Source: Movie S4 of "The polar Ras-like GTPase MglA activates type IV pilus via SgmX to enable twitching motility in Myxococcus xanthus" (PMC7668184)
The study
Type IV pili are surface filaments, built from the pilin PilA, that extend and retract to pull cells over surfaces. Twitching in M. xanthus was already known to depend on MglA, a small Ras-like GTPase. The authors label pilin in living cells, film it, and compare strains to ask how pili are regulated.

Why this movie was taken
It shows a cell of strain RM390, in which mglA is deleted (ΔmglA). The cell makes normal PilA plus a cysteine variant, PilA D71C, which is labelled by a cysteine-reactive Alexa Fluor 488 dye added from outside; excess dye is then washed away. The greyscale signal (bright on dark) therefore reports labelled pilin. Cells are in a microfluidic channel on glass coated with carboxymethylcellulose, filmed by TIRF microscopy. Single panel, one image every 2 s for about 2 min; the clock in the frame gives seconds. Scale bar 2 µm.

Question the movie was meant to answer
In a cell without MglA, how is labelled pilin distributed, and are any filaments seen, and if so where and when?

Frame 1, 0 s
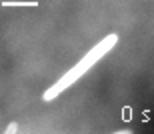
The type IV pilus machine of *Myxococcus xanthus* draws on PilA stored in the inner membrane. From other work, the ATPase PilB drives polymerisation of these subunits into a filament that exits through the outer-membrane secretin PilQ. PilT then powers retraction, returning subunits to the membrane and pulling the cell forward once the tip has stuck. Core machines sit at both poles, yet wild-type cells normally pilate only at the leading pole, where GTP-bound MglA accumulates. This cell lacks MglA, so the movie asks whether its machines can still build pili, and where.

At this moment the cell, a rod about 5 µm long, holds abundant labelled pilin along its whole length and shows no filament at either pole or along its sides. The dye has therefore reached PilA D71C in the cell body, most likely in the membrane pool, so a shortage of pilin is an unlikely reason for bare poles. The body signal is saturated, which hides any polar enrichment. One frame cannot separate a cell that never assembles pili from one between extensions, and TIRF would miss filaments pointing away from the glass. The diffuse haze around the cell is probably residual dye or shed pilin, and could mask a faint pilus.

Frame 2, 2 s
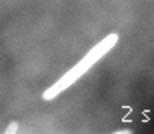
The ΔmglA cell shows no sign of pilus activity over these 2 s: both poles and the flanks remain free of filaments, and labelled pilin still fills the whole body. The cell also stays in place. That gives no hint of a pilus too faint or too far from the glass to see retracting and hauling the cell along, although an unattached pilus would not move it, and adhesion to the coated glass could resist a weak pull.

In other type IV pilus systems, filaments grow and shorten at roughly half a micron to a micron per second. An extension begun just after the first frame could therefore already be long enough to see here, so the interval is informative, but far too short to call the machines inactive. Without MglA they may start assembly rarely or not at all, and only longer observation can tell these apart.

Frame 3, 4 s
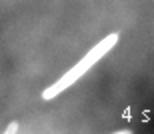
The ΔmglA cell has probably begun to extend a pilus from one pole. A faint, tapered spike of labelled pilin, roughly 0.4 µm long, now projects from the pole farther from the neighbouring cells, where the outline was smooth 2 s ago. The opposite pole and the flanks stay bare. A pilus machine at this pole can then start assembly without MglA, presumably with PilB adding subunits from the membrane pool. That would agree with other work, in which ΔmglA cells make pili at a reduced level (PMC7519303). A cell lacking PilB, labelled and filmed the same way, shows no polar spike of this size in 2 min, which favours a real filament.

The evidence is still one frame at the edge of a saturated body. The spike could be an existing pilus swinging into the TIRF layer, or pilin debris touching the pole. The cell has not advanced toward the spike, so there is no sign of an attached pilus retracting and pulling it.

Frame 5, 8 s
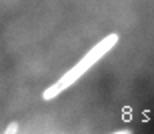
The ΔmglA cell has not sustained its probable pilus: the spike at the pole farther from its neighbours is gone by 6 s and has not returned at 8 s, leaving both poles and the flanks bare. Losing about 0.4 µm within 2 s is well within the reach of PilT, since type IV pili elsewhere retract at about a micron per second and *M. xanthus* is reported to be similar (PMC4449605). A brief extension followed by retraction therefore fits. A filament tilting out of the TIRF layer, or labelled debris drifting off, would look the same, and a single frame cannot separate them.

The cell has not moved toward that pole, so nothing suggests a filament anchored to the glass and pulled. Labelled pilin still fills the body; a small dimmer patch near the opposite pole has dropped below saturation, perhaps through bleaching or slight lifting from the glass, and says little about assembly.

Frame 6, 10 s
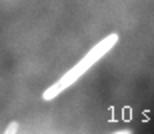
The ΔmglA cell did not visibly change over these 2 s: both poles and both flanks remain free of filaments, the cell stays in place, and labelled pilin still fills its body. The brief spike at the pole farther from its neighbours has not come back, so if it was a pilus, that machine has not followed it with another visible extension. Lasting absence would fit machines that rarely start assembly without MglA, but 10 s is still too short to judge, and sub-second stubs between frames would be missed.

The small dim patch near the opposite pole persists in the same place and is slightly fainter. That weakens my suggestion of bleaching, which should deepen it unless membrane pilin diffuses in; a local gap in contact with the glass is a simpler guess. The surrounding haze shifts only as diffuse clouds, with no thread connected to the cell.

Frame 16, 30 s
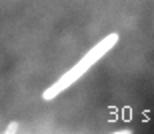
The ΔmglA cell still shows no pilus assembly: its poles and flanks are bare at 30 s, as in every frame since 10 s, and the spike seen at 4 s has not returned. A bare stretch of more than 20 s means that the machines start a lasting extension at most now and then without MglA, even though labelled pilin still fills the body. It cannot show whether PilB fails to start polymerisation or PilT removes stubs too quickly to catch, because a stub that grew and shrank within 2 s would fall between frames.

The cell has made no net displacement in 20 s, so there is no sign of productive pulling by pili too faint to see. The dim patch near the opposite pole has come and gone, and is absent now. Irreversible bleaching without replacement is therefore ruled out; the envelope probably settled back against the glass, though labelled pilin diffusing in the membrane could also have refilled it.

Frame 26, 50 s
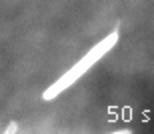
The ΔmglA cell is now extending what is very probably a pilus, from the same pole that showed the brief spike at 4 s. The pole is bare at 34 s, carries a small stub at 36 s and a thin filament of about 0.6 µm at 38 s. From 40 to 44 s it is shorter and changes angle, then it lengthens again to about 0.8 µm at 48-50 s. Its persistence for some 14 s, lengthening and polar base fit a filament built by a polar machine and argue against drifting debris. A cell without PilB, filmed the same way, makes nothing like it, so PilB most likely drives the growth. A machine can therefore assemble a pilus without MglA, and the 4 s spike looks more like a short-lived pilus.

The growth is uneven: at least 0.15 µm/s between 36 and 38 s, but under 0.1 µm/s from 44 to 50 s. PilB may be working in bouts, alternating with PilT, or a filament may be tilting through the TIRF layer; two successive pili would also fit. The opposite pole stays bare and the cell has not advanced, so there is no sign of an anchored, pulling pilus.

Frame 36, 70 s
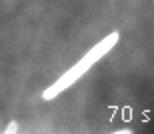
The ΔmglA cell has lost its polar pilus, built another at the same pole and lost that too. The filament of about 0.8 µm at 50 s is gone by 52 s, leaving at most a low stub until 56 s. At 58 s a new filament of roughly 0.6-0.7 µm stands at this pole. It is about 0.5 µm long at 60-64 s, shrinks to a remnant at 66 s and is not distinguishable at 68-70 s. The pole therefore goes through repeated cycles, and the first loss, at least 0.3 µm/s, is faster than the growth seen just before it. That fits PilT pulling pilin quickly back into the membrane, and other work supports retraction in ΔmglA cells, because deleting *pilT* as well leaves more pili on the surface (PMC7519303). Tilting out of the TIRF layer or breakage could also remove a filament this fast, and a filament that only swung out and back would mimic two pili.

The pole and body do not visibly advance during either loss, so the tips were probably unattached or the pull too weak. The opposite pole remains bare.

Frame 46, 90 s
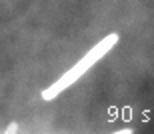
The ΔmglA cell has not rebuilt a pilus at the pole that made the earlier filaments: in every frame from 72 to 90 s that pole carries no more than a slight fuzz, most noticeable at 78-80 s, and at 90 s it is smooth. That machine has rested for at least 20 s even though labelled pilin remains plentiful, so assembly without MglA is intermittent.

The opposite pole, bare until now, is probably becoming active. From 86 s labelled pilin forms a small bulge at one corner of this pole, and at 90 s the outline is squared there, with a projection of about 0.3 µm. Its presence in three successive frames at the same corner favours a short pilus, or pilin gathered at a pilus machine, over drifting pilin, though it is too short to call a filament. If it lengthens, both poles' machines can assemble pili without MglA.

The dim patch near this pole reappears at 84-88 s and is gone at 90 s. This reversibility favours small changes in the envelope's contact with the glass, so the squared outline could also partly reflect that movement. The cell has not advanced, giving no sign of a pulling pilus.

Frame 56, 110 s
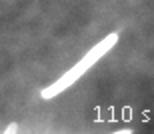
The ΔmglA cell has now extended filaments from both poles. At the opposite pole, the bulge at one corner brightens at 92 s and becomes a thin filament of about 0.7-0.8 µm at 94-96 s, pointing steeply away from the cell's long axis. It shortens at 98-100 s and is barely there at 102 s, most likely retracted by PilT. Both poles' machines can therefore build pili without MglA. Labelled pilin gathers at this corner again from 104 s and spreads into a broad glow at 106-110 s, in which no single filament can be resolved.

The first pole, bare at 100-104 s, starts again: a faint stub at about 106 s is a filament of roughly 0.7 µm at 108-110 s. With the renewed glow opposite, the two poles may be active at the same time. In wild-type cells only one pole is piliated at a time, and electron microscopy of ΔmglA cells also found pili at one pole only (PMC7519303), so overlap would be notable, but the glow is not proof of a second pilus.

The cell has not advanced toward either filament. At 106-110 s the tip of the glowing pole leans by under 0.1 µm toward the side where its filament emerged; a weak pull is possible, but so is a small shift on the glass.

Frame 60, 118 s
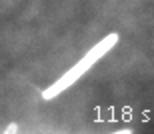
The ΔmglA cell has lost the pilus at its first active pole and is now building another at the opposite pole. The first filament, about 0.7 µm at 110 s, is barely a stub at 112 s and gone by 114 s, most likely retracted by PilT, although tilting out of the TIRF layer is possible. At the other pole the broad glow shrinks after 112 s to a bulge at 114 s. A filament of roughly 0.6 µm stands there at 116 s, and by 118 s it is thin and about 1.2 µm long, the longest of the movie. It leaves from the same corner and at the same steep angle as the filament of 94-96 s, which suggests that the same machine has fired again. Its apparent growth, about 0.25 µm/s, is faster than the slow growth at the first pole near 50 s.

In wild type, MglA-GTP at the leading pole directs assembly there, so its loss may leave each machine to fire by chance; one cell cannot show whether the poles are coordinated. The tip of this pole, which had leaned by up to about 0.1 µm by 112 s, has mostly straightened by 114 s, and the cell as a whole has not moved appreciably, so no pilus has visibly hauled it.

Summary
A *Myxococcus xanthus* pilus machine polymerises PilA from the inner membrane into a filament using PilB, and PilT powers its return. These roles are known from other work; the movie shows only labelled pilin. In wild type, MglA-GTP marks the pole that pilates. This ΔmglA cell kept labelled pilin along its whole body for 118 s and extended short filaments from both poles in turn, with a clear one in about a third of the frames.

The pole farther from its neighbours made a brief spike at 4 s. It carried a filament from 36 to 50 s, with peaks of about 0.6 µm at 38 s and 0.8 µm at 48-50 s, lost it by 52 s, had another at 58-64 s, and a last one, about 0.7 µm, at 106-110 s. The opposite pole showed a bulge at one corner from 86 s, a filament of 0.7-0.8 µm at 94-96 s, a broad glow at 106-112 s, and a filament reaching about 1.2 µm at 116-118 s. PilT retraction probably explains the losses, though tilting out of the TIRF layer is possible. The cell as a whole did not move appreciably, so no pilus visibly hauled it.

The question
Labelled pilin fills the cell body, but saturation hides any polar enrichment and TIRF does not separate membrane from interior.

Without MglA, this cell still assembles filaments, seen only at the poles and never along the flanks: at one pole at 36-50, 58-64 and 106-110 s, at the other at 94-96 and 116-118 s. The single-frame spike at 4 s is less certain, and the glow at 106-112 s is unresolved. Cells lacking PilB or SgmX, filmed the same way, show no such filaments, so these are real products of the pilus machine. MglA is therefore not strictly required for assembly. In the authors' movie of a labelled cell with MglA, one pole repeatedly extends filaments, some of them longer, and the cell travels, so here pili look short and unproductive. Other work agrees that MglA stimulates rather than permits assembly: by electron microscopy 31% of ΔmglA cells had pili, against 83% of wild type, with fewer per pole, and ΔmglA cells did not move by pili (PMC7519303). One cell cannot give a frequency.

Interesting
First, both poles fired within two minutes. Activity was confined to one pole until about 66 s and mostly at the other from 86 s, with possible overlap at 106-110 s. Electron microscopy found no ΔmglA cell with pili at both poles at once (PMC7519303), which alternation could explain, or the poles may fire by chance. Confidence is high that both poles fired and low for any coordination. Scoring both poles over time in many ΔmglA cells against an independent-firing model would test it.

Second, growth was uneven and loss could be fast: under 0.1 µm/s from 44 to 50 s, about 0.25 µm/s between 116 and 118 s, but a loss of at least 0.3 µm/s between 50 and 52 s. Without MglA, PilB engagement may be intermittent while PilT works normally. Confidence is low, because tilt changes apparent length. Faster three-dimensional imaging, with and without PilT, would separate growth, retraction and tilt.

Third, the filaments of 94-96 and 116-118 s left the same corner of the pole, both about 70° off the long axis. A machine may sit off-centre there and be reused. Between them that pole's tip leaned by up to about 0.1 µm toward the same side and relaxed by 114 s, perhaps from a weak pull, though a cell without pili can shift almost as much. Confidence is moderate for the shared corner and low for the pull. Imaging tagged PilQ with labelled pilin, below saturation, would locate the base.

